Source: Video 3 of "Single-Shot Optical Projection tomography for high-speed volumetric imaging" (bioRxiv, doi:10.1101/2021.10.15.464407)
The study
The authors build a low-cost optical projection tomography system in which four cameras record eight views of a sample at the same moment, without rotating it. Each set of eight views is computed into one 3D volume. They try it on moving samples.

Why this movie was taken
It is a test on a live animal, a wild-type zebrafish embryo 4 days post fertilisation, awake, in a water-filled tube of 0.8 mm inner diameter in which it could move. There is no fluorescent marker: contrast is absorption of transmitted white light, helped by natural pigment. Intensity is inverted, so brighter means more absorption. Each frame is a greyscale rendering in a wireframe box. The same 80 volumes, 16 ms apart (62.5 volumes/s, 8 ms exposure, 1280 ms in all), are replayed from four viewpoints 90° apart, so changes of viewpoint are made in software and the time sequence repeats. The clock is at upper left in the first frame; the last frame has none. Playback is 20 volumes/s, about 3 times slower than real time. Scale bar 100 µm.

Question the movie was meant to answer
What body structures and what movements, if any, can be made out in the embryo, and from which viewpoints?

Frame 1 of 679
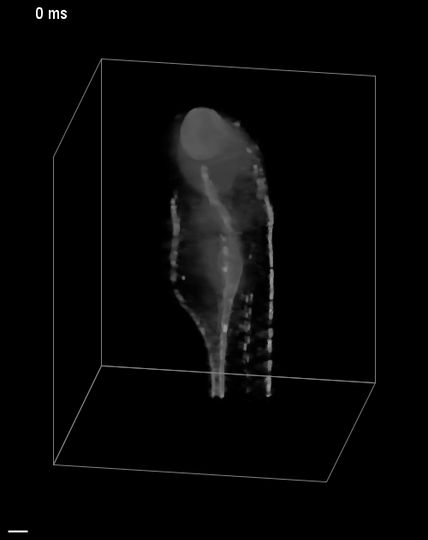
The animal is a 4-day-old zebrafish seen from the side, head up, with its tail beyond the imaged volume. Melanin supplies most of the contrast. The retinal pigment epithelium, which screens the photoreceptors, makes the eye a dense, rounded mass. Melanophores, derived from the neural crest, outline the trunk in the usual larval stripes: a nearly continuous dorsal stripe along the back, a broken row probably at the horizontal myoseptum between the muscle halves, an inner line probably above the gut, and a ventral stripe over the bulging belly that tapers toward the tail. The diffuse swelling inside the belly is probably remaining yolk with gut or swim bladder; absorption alone cannot separate them. Muscle and brain are almost transparent, so the pigment cells serve as natural landmarks for the body wall.

At this age, spinal circuits drive alternating trunk contractions in brief swimming bouts, and the heart beats about two to three times a second. The 1.28 s recording could therefore catch several heartbeats, and perhaps eye, jaw, fin or trunk movements, although 16 ms sampling would resolve fast tail beats only coarsely.

At 0 ms the trunk is held straight, with no bend in the dorsal stripe. That fits a resting posture, but one volume cannot show whether the animal is moving.

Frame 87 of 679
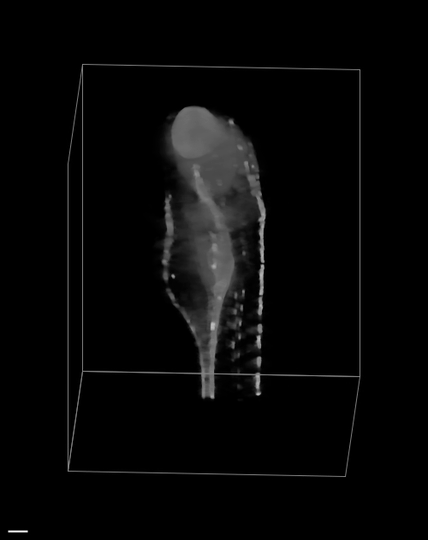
The heart beats about two and a half times a second through this first replay, just inside the front end of the belly pigment, below and behind the eye. Blood absorbs light, so a chamber absorbs more as it fills. One chamber next to the belly wall fills at about 300, 690 and 1060 ms; a second, some 50 µm deeper, peaks roughly 100 ms before it. An atrium emptying into a ventricle would give that order, so they are probably atrium (deeper) and ventricle (by the wall), although nothing labels them. About 150 beats a minute is slower than the roughly 200 reported for zebrafish embryos at 28 °C (PMC7005164); cooler water could explain it.

The trunk shows no large bend from the side: the dorsal stripe stays straight and the body only wanders about 10–15 µm toward back and belly. Sideways bends lie mostly along the line of sight, so this does not prove rest, and a faint flutter of the hind trunk hints at one.

Once the recording ends at 1264 ms, the turn is the software viewpoint, not a body roll. It separates the myoseptum row into two staggered lines, so my single row is probably the left and right lateral stripes. Separate melanophores also become distinct on the top and back of the head.

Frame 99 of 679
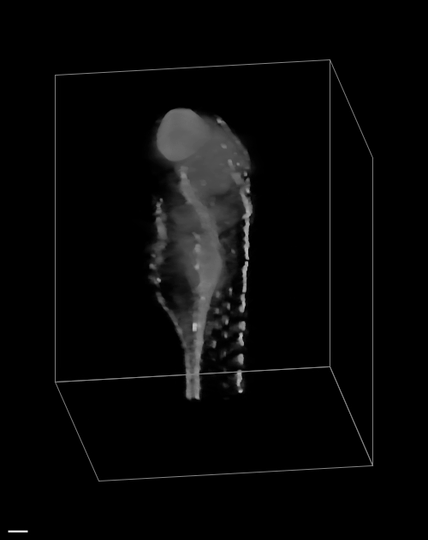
The larva is shown at one frozen time point here: eye, belly and pigment stripes turn with the wireframe box as one rigid body, and the brightness flicker that marks each new volume has stopped. This is the software turn, not a body roll, and it says nothing about behaviour.

The new angle does clarify the anatomy. Behind the belly, the lateral melanophores spread into staggered rows, supporting separate left and right lateral stripes. The posterior dorsal stripe resolves into clumps very roughly 80–90 µm apart, close to one muscle segment, so the pigment cells may follow the segmental pattern, although spacing alone cannot prove it. Pigment along the belly wall also separates into scattered spots, suggesting that melanophores spread across the yolk surface rather than forming one midline row. The two eyes are still not separable, probably because they overlap.

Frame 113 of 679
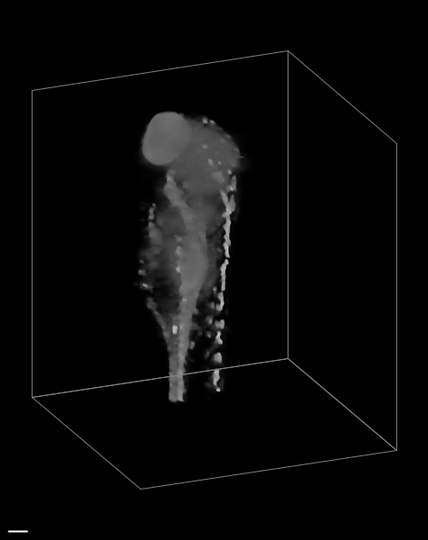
The larva is still shown at one frozen time point: the eye, belly and pigment lines turn together with the box, so this software turn says nothing about what the animal is doing.

As the view swings away from a pure side view, the dorsal and belly-side pigment lines draw closer together and the lateral melanophores crowd up against the dorsal stripe. Just behind the head, the dorsal stripe broadens into what look like two strands, so the melanophores there probably lie on either side of the midline, as they do over the hindbrain in other larvae. The head melanophores are now spread across the head surface.

I would revise my earlier labels: the inner band that continues into the tail is more likely the ventral stripe below the muscle, perhaps overlapping gut, and the belly row the yolk-sac stripe that joins it behind the belly. A second eye is still not separable.

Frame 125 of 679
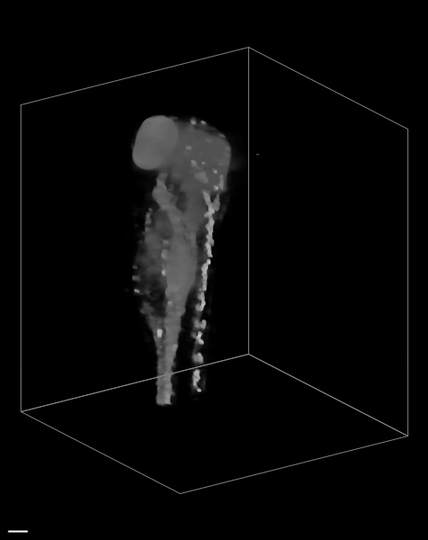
The larva remains frozen at one time point while eye, belly and pigment lines turn together with the box, so nothing here bears on its behaviour.

Just behind the head, the dorsal stripe now opens into a short fork, which strengthens the case for melanophores on both sides of the midline there, joining into one stripe further back. Most lateral melanophores of the hind trunk now line up with the dorsal stripe and are harder to tell apart.

The swelling in the body cavity stays broad as the angle changes, so it is a rounded organ rather than a flat sheet of pigment. It lies on the back side of the fainter, spot-covered belly, which makes a swim bladder under a melanophore covering more likely than yolk; the remaining yolk is probably the fainter region. Absorption alone cannot confirm this.

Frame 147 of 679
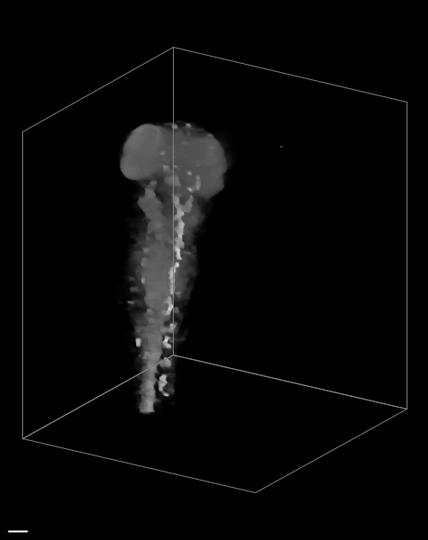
The larva is still frozen at one time point, the whole body turning rigidly with the box, so this interval cannot show swimming, eye or jaw movement.

The view now approaches the back, and bilateral anatomy emerges. The far side of the head fills out into a rounded bulge opposite the near eye, most likely the second eye, until now hidden by overlap. The head is now about 500 µm across, plausible for two eyes flanking the brain at this age. Melanophores on the top of the head lie between them, and the fork behind opens further, its arms probably flanking the hindbrain.

Faint body wall now appears on the far side of the dorsal stripe too, so the trunk bulges to both sides around the gut, yolk and probable swim bladder. The central swelling remains broad, fitting a rounded organ, though pigment overlying it could contribute. In the hind trunk, the dorsal and ventral stripes converge but remain separate, as the view is not yet fully dorsal.

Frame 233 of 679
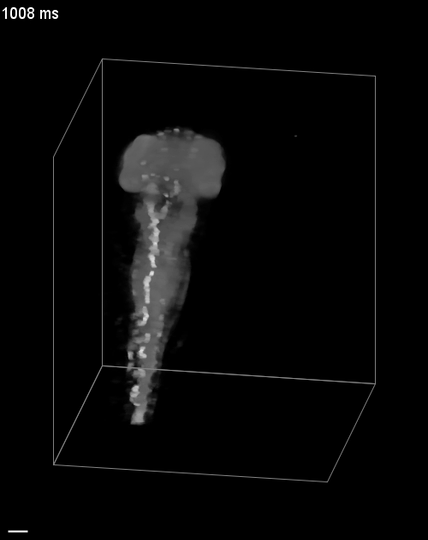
The larva is not at rest: seen from near the back, its hind trunk swings from side to side about 20 times a second throughout this replay, up to 1008 ms. The swing grows toward the tail, from under 1 µm either side at the head and about 7 µm at mid-trunk to about 15 µm where the imaged volume ends. Each point lags the one ahead of it, by nearly 20 ms over about a millimetre, so a small bend runs from head to tail, while the head recoils slightly the other way. These are the marks of undulatory swimming by alternating left and right muscle. Other larvae of this age beat at 20–40 Hz, with the largest bends far back (PMC7029186), so the tail beyond view probably swings further.

The body does not advance, perhaps because the beats are weak or the tube holds it. Passive vibration is less likely, since the head stays within about 4 µm. With only three volumes per beat, the wave is coarsely sampled. It was hidden in the side view because it lies along that line of sight; these are the same volumes.

Both eyes now flank the head, and no large eye rotation is visible. Melanophores on both sides of the dorsal stripe support paired lateral stripes. The heartbeat is lost here behind other tissue.

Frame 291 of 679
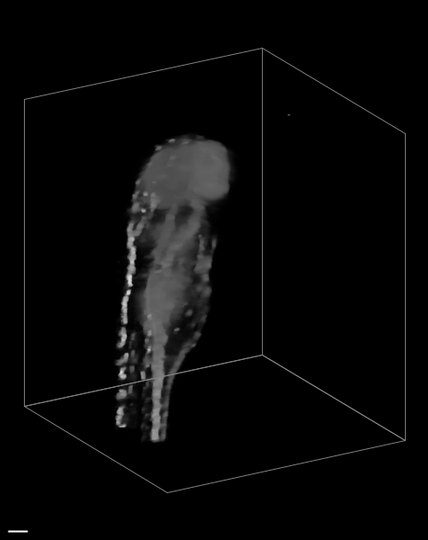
The larva keeps beating its hind trunk from side to side at about 20 Hz to the end of this replay at 1264 ms, with no gliding pause and no forward progress. Other 4–5-day larvae usually swim in episodes of hundreds of milliseconds, while longer episodes are typical of 2–3 days (PMC7029186), so this is a long, weak episode for the age. From then on time is frozen and eyes, trunk and box turn together with the software viewpoint.

As the view leaves the back, the dorsal stripe separates from the ventral one across a nearly clear space, where weakly absorbing muscle, notochord and spinal cord should lie. Lateral melanophores reappear within that space in two broken rows. The central swelling now tapers smoothly into the ventral stripe, which fits melanophores covering a swim bladder and continuing along the roof of the body cavity, although gut could contribute. The belly row curves in behind the yolk but still runs beside the ventral stripe at the tail end, so my earlier claim that they join was probably wrong; hindgut and yolk extension may lie between.

Behind the eye, clear gaps between absorbing strands remain unidentified.

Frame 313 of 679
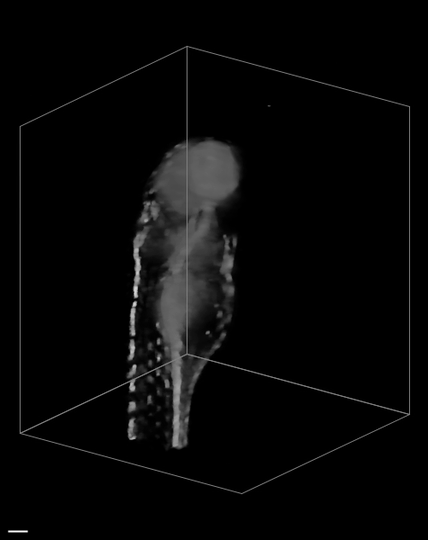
The larva is again shown at one frozen time point: eyes, trunk and box turn together as the software viewpoint moves toward the other flank, so its swimming and heartbeat cannot be followed here.

The turn strengthens the case for paired lateral stripes. In the hind trunk, the row nearer the dorsal stripe and the row nearer the ventral stripe draw together toward mid-height. That is expected of melanophores on the left and right flanks at a similar level, probably along the horizontal myoseptum. The eyes increasingly overlap, and the near one looks rounder than it did from the back, as expected for an eye flattened along its optical axis.

Behind the eyes, the absorbing strands also close up into an oblique band reaching the central swelling. They are therefore probably left-right partners, perhaps pharyngeal or pigmented tissue. The faint region between this band and the front of the belly pigment is where the first side view showed two chambers beating, so the heart lies there with weak contrast rather than none.

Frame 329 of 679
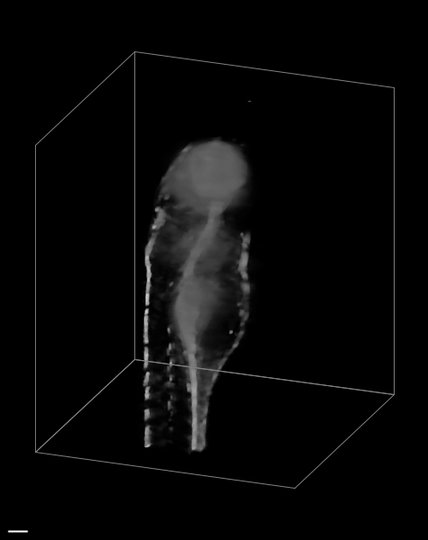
The larva is still frozen at one time point: eyes, trunk and box turn together toward the second flank, so only anatomy can be read here.

The near-profile view gives the clearest evidence yet for paired lateral stripes. In the hind trunk, the two melanophore rows have merged almost into a single broken line about midway between the dorsal and ventral stripes, roughly 120 µm from each. Left and right cells therefore sit at the same level, probably where the horizontal myoseptum divides the muscle, a route pigment cells are known to follow in zebrafish.

The oblique band behind the eyes narrows to a thin strand, so it is broad from left to right but shallow, perhaps pigment along the roof of the pharynx. The central swelling has a sharp upper border and fades below, which fits melanophores capping a swim bladder. Faint cross-bands between the stripes resemble muscle segments, but could be streaks from eight-view reconstruction.

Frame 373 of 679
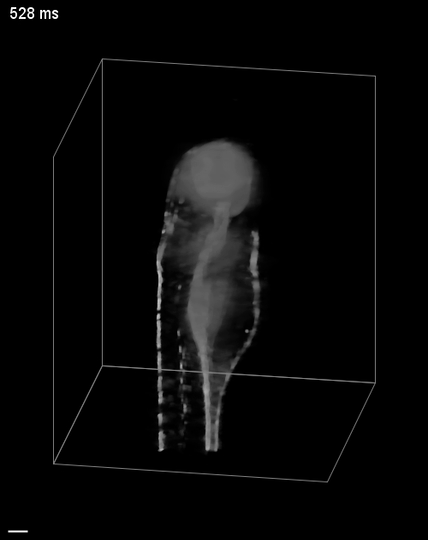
The heart shows again as the recording replays from the second flank, here up to 528 ms. Just inside the front of the belly pigment, the chamber by the belly wall fills between about 220 and 350 ms and has emptied by about 390–480 ms, while the deeper chamber peaks near 190 ms, before it. This is the first beat seen from the other side, with the same place and timing, so it is no accident of one viewpoint.

The back and belly outlines hold, because the side-to-side beating of the hind trunk seen from the back now lies mostly along the line of sight again.

The left and right lateral melanophores nearly overlap midway up the hind trunk, as expected along the horizontal myoseptum. Ventrally, two pigment lines now run about 55 µm apart to the end of the imaged volume, supporting a narrow tissue between them, probably hindgut and yolk extension. The faint trunk cross-bands run straight, whereas muscle segments at this age are chevron-shaped, so reconstruction streaks now seem likelier.

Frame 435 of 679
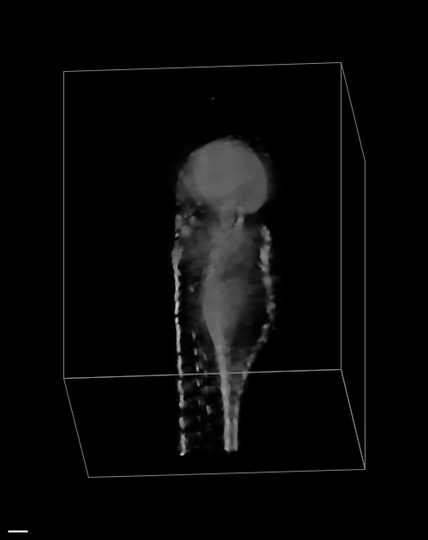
The heart beats twice more before this replay ends at 1264 ms, the chamber by the belly wall filling around 700 and 1050 ms and the deeper one about 100 ms earlier each time. That makes three regular beats roughly 380 ms apart, or about two and a half a second. From the flank the back and belly outlines hold, but the body drifts by about 10–15 µm and the side-to-side trunk beat stays hidden along the line of sight. The later change is the software turn, with time frozen, now past the second flank and toward the belly.

The turn separates the left and right lateral melanophores again, to roughly 35–50 µm apart in the hind trunk, confirming that they overlapped only in profile. The second eye emerges on the ventral side of the near one, and belly pigment breaks into scattered cells across the yolk wall. Behind the eyes, the thin strand opens into separate strands and the central swelling's edge softens, both fitting a shallow, left-right pigment sheet over the pharynx and probable swim bladder. The trunk cross-bands still run straight out from dorsal melanophores, favouring reconstruction streaks over muscle segments.

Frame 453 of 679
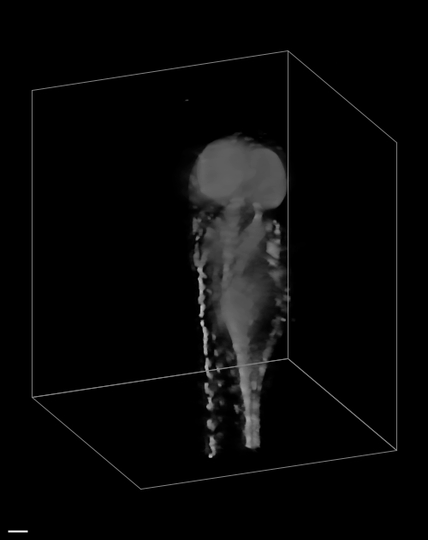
The larva is frozen at one time point: eyes, trunk and box turn together toward the belly side, so this interval shows anatomy only.

The second eye now stands clear enough for a notch to appear between the two. Behind them, the absorbing strands open into a V that converges on the central swelling, fitting left and right partners along the pharynx or front body wall, although their identity stays open. Through the transparent trunk, the front of the dorsal stripe again splits in two, consistent with melanophores on both sides of the midline.

Behind the belly, the dorsal and ventral stripes draw closer, and the two ventral lines close from about 55 to 30–45 µm apart, as expected if one lies below the other. The whole ventral band nevertheless stays about 80 µm wide, so its pigment probably also extends to the left and right of the hindgut and yolk extension. The straight trunk cross-bands largely give way to separate spots, further favouring streaks over muscle segments.

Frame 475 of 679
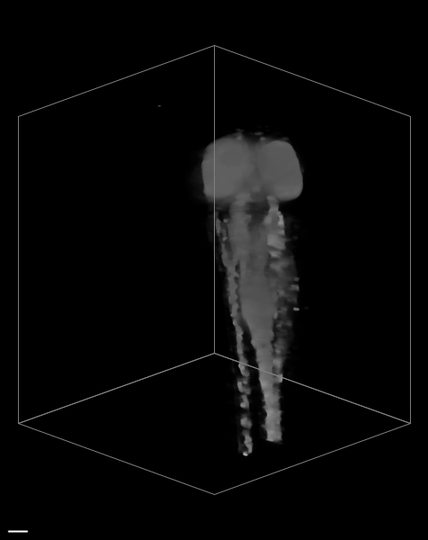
The larva remains frozen at one time point as the software viewpoint swings toward the belly, eyes, trunk and box turning together.

Both eyes now lie side by side with a cleft between them, across a head about 500 µm wide, a little narrower than from the back. Behind them, the V of absorbing strands has opened into two nearly parallel strands, one behind each eye, which strengthens the case for left-right partners, although belly pigment now overlaps the nearer one.

In the hind trunk, the lateral melanophores that lay between the stripes now crowd against the dorsal stripe and are hard to separate from it. The paired ventral lines have merged into one band roughly 75–80 µm wide, about as wide as the two lines together measured across in profile. The ventral pigment is therefore about as broad from left to right as it is deep, so melanophores probably surround the gut region on both sides rather than forming only two thin lines stacked one below the other.

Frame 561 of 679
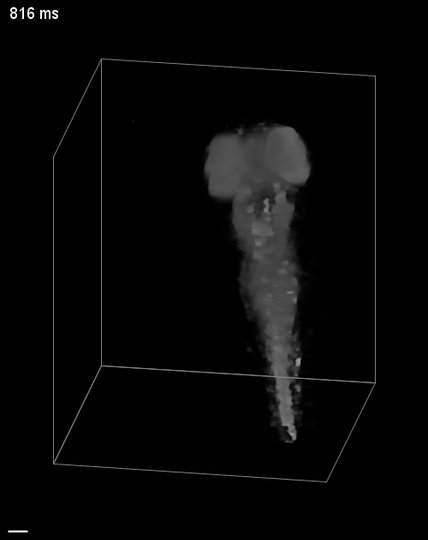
The larva is swimming weakly in place in this final replay, now seen from close to the belly. From 0 to 816 ms the ventral stripe swings from side to side at about 20 Hz, by about 15 µm either way at the tail end of the volume, less at mid-trunk and under 1 µm at the head. The swing again arrives later toward the tail, as a head-to-tail swimming wave would, and nothing advances along the tube. It is an independent angle on the same beats, not a new episode.

From below, the dorsal stripe disappears behind the ventral one, and scattered melanophores flank them on both sides, roughly 130 µm apart: the left and right lateral stripes at nearly their full separation. Melanophores also dot the yolk and belly wall.

Behind the eyes, the two strands sit on either side of a midline cluster of pigment. Beside this cluster a weak pulse, only several per cent, keeps the timing of the chamber by the belly wall, so the cluster probably lies over the pericardium; pigment and other tissue along the line of sight make this a poorer angle for the heart than the flanks. The eyes and the jaw region between them show no clear movement.

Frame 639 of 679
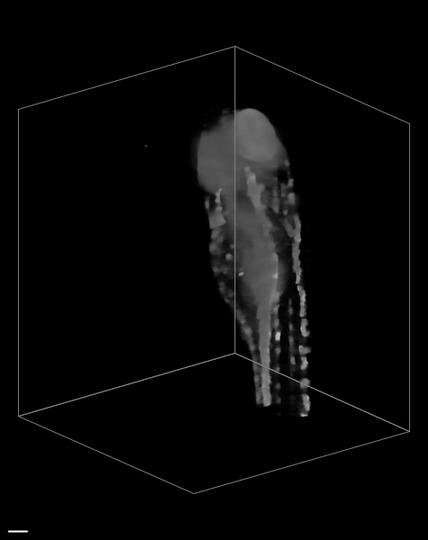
The larva keeps up its small side-to-side trunk beat to the end of this last replay at 1264 ms. Seen from the belly, the beat is as large in the second half of the recording as in the first, so the swimming episode has neither started nor stopped within view, and the head stays almost still. From then on time is frozen, and eyes, trunk and box turn together back toward the first flank, so the unfolding stripes are not a body roll.

The turn shows how the pigment is layered. The dorsal stripe emerges from behind the belly, with clumps mostly 80–90 µm apart in the hind trunk, and two broken lateral rows separate between it and the ventral stripe. Belly melanophores shift away from the central swelling, which shows they lie on the outer yolk wall. The swelling regains a sharp dorsal edge running into the ventral stripe, again fitting a pigment cap over the probable swim bladder. The cluster behind the eyes moves to the ventral outline, next to where the heart beat in the side views, so it is superficial and probably over the pericardium.

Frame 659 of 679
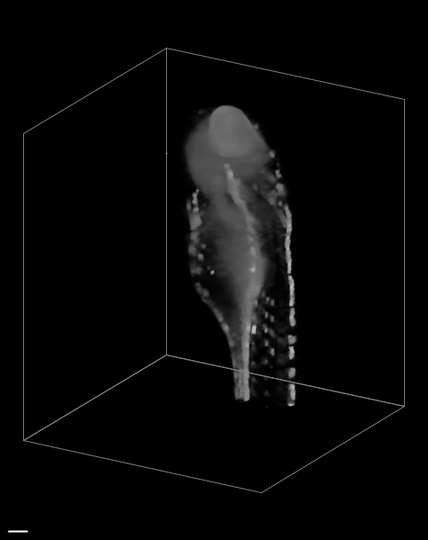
The larva is frozen at one time point as eyes, trunk and box turn together toward the first flank, so its beating trunk and heart cannot be followed here.

The turn brings the left and right flanks back into register. In the hind trunk, the two lateral melanophore rows close from about 75 to roughly 30 µm apart, while the dorsal and ventral stripes separate from about 200 to 225 µm. That is expected of paired lateral stripes at one level, probably the horizontal myoseptum, between midline stripes above and below the muscle. One strongly absorbing spot instead stays beside the ventral stripe, so it is probably a melanophore outside the lateral rows.

Just behind the head, the strands of the dorsal stripe draw together, fitting cells on both sides of the midline. The strands behind the eyes also collapse toward one oblique line running into the central swelling's upper edge, again favouring a shallow left-right sheet. The pigment cluster stays on the ventral outline, supporting a superficial position over the pericardium or front yolk.

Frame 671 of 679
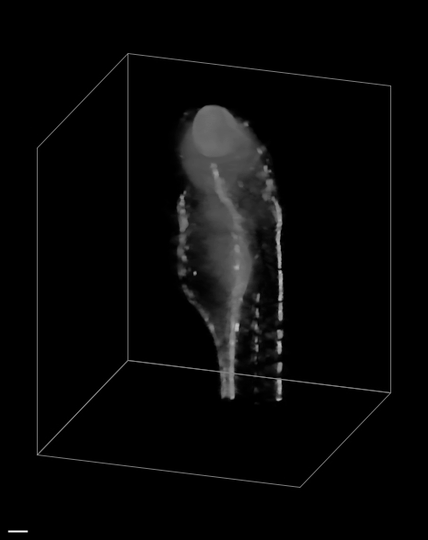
The larva is still frozen at one time point: eyes, trunk and box turn together through the last part of the software rotation, back almost to the first flank, so only anatomy can be read.

The hind-trunk lateral melanophores now merge into almost one broken line, about 120 µm from both the dorsal and ventral stripes. The same overlap appeared at the same height from the second flank. Seeing it from both sides is strong evidence for paired left and right lateral stripes at one level, probably along the horizontal myoseptum. The strongly absorbing spot stays beside the ventral stripe, confirming that it lies outside those rows.

Behind the near eye, the pigment strand narrows to a thin line and continues as spots slightly inside the central swelling's dorsal edge. That still fits a shallow sheet over the pharynx, but the spots need not mark the swelling's border, as I had implied; its identity as swim bladder remains probable only.

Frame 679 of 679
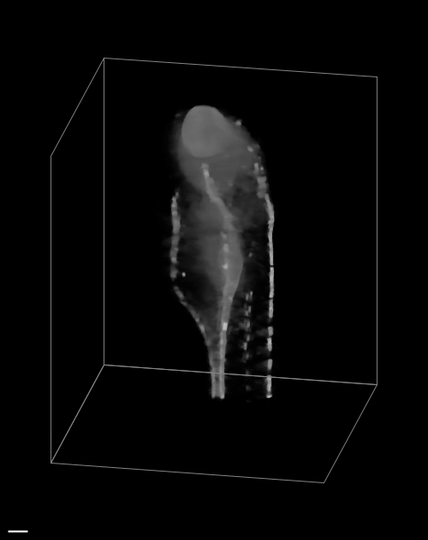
The larva ends frozen at one time point, as the software turn stops near the first flank; eye, trunk and box still rotate together.

In the hind trunk, the lateral melanophores pass through their tightest overlap and then part again into two staggered rows roughly 20 µm apart. Rows that cross like this must lie at different depths at a similar height, as left and right lateral stripes would. The strongly absorbing spot now moves onto the ventral stripe, so my "beside" reflected the viewing angle: it is probably a melanophore at the ventral stripe's level but off to one side.

Across all viewpoints, each shows a different part of the living animal. Profile best separates the stripes by height and shows the heart, with two chambers beating nearly out of step about two and a half times a second. Back and belly views show the two eyes and the small 20 Hz side-to-side wave of the hind trunk, which profile hides. The larva is therefore swimming weakly in place rather than resting, and the swim bladder is only a probable identification.

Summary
The movie shows a 4-day-old zebrafish whose pigment cells mark its body plan while its heart beats and its hind trunk makes small swimming movements in place. Retinal pigment makes the eyes dense. Melanophores, known to come from the neural crest, form a dorsal stripe, paired lateral stripes, a ventral stripe and scattered cells over the yolk wall. The nearly transparent tissue between them should hold muscle, notochord and spinal cord. A tapering swelling is probably the swim bladder under a melanophore cap.

The same recording, clocked up to 1264 ms, is replayed four times; between replays time is frozen and only the viewpoint turns. The hind trunk swings from side to side at about 20 Hz throughout, by about 15 µm either way at the end of the imaged volume and under 1 µm at the head. The swing arrives later toward the tail, as in undulatory swimming, yet the body does not advance. Two heart chambers fill in turn about 2.5 times a second, three beats in all; the deeper is probably the atrium and the one by the belly wall the ventricle.

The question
Both structures and movements can be made out, from different sides. Profiles from either flank best separate the dorsal, lateral and ventral stripes, the belly outline and the probable swim bladder, and their replays (frames 1–80 and 340–419) show the heartbeat just inside the front of the belly pigment. From the belly the pulse is weak, and from the back I could not find it.

Back and belly views show both eyes, paired strands behind them and left-right melanophores, and their replays (frames 170–249 and 510–589) show the side-to-side trunk beat, which profile hides along the line of sight. No body roll, large bend, forward progress, or clear eye or jaw movement is visible; small eye rotations cannot be excluded. The replays are views of the same volumes, not independent recordings.

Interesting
First, the trunk beats steadily for the whole recording without a glide or any progress, whereas other larvae this age usually swim in episodes of hundreds of milliseconds at 20–40 Hz (PMC7029186). I am confident of the movement, and moderately that it is active swimming: rendered brightness also flickers near this rate, but the head stays still and the bend lags toward the tail. Weak thrust or the narrow tube could explain the lack of progress. Imaging the whole tail, faster and in wider tubes, and repeating under anaesthetic, would test this.

Second, blood alone gives enough absorption to separate two heart chambers nearly out of step. I am confident of the beat, less of the chamber names. A heart-muscle reporter would settle them.

Third, dorsal melanophores in the hind trunk form clumps mostly 80–90 µm apart, close to one muscle segment. Segmental tissue may space them, with low to moderate confidence, since the muscle boundaries are unseen. A muscle-boundary label would test this.

Fourth, two absorbing strands behind the eyes collapse into one oblique line in profile, so they are probably left-right partners, perhaps pigment over the pharynx or front body wall. Comparison with a pigment-free mutant would show whether melanin makes the contrast.

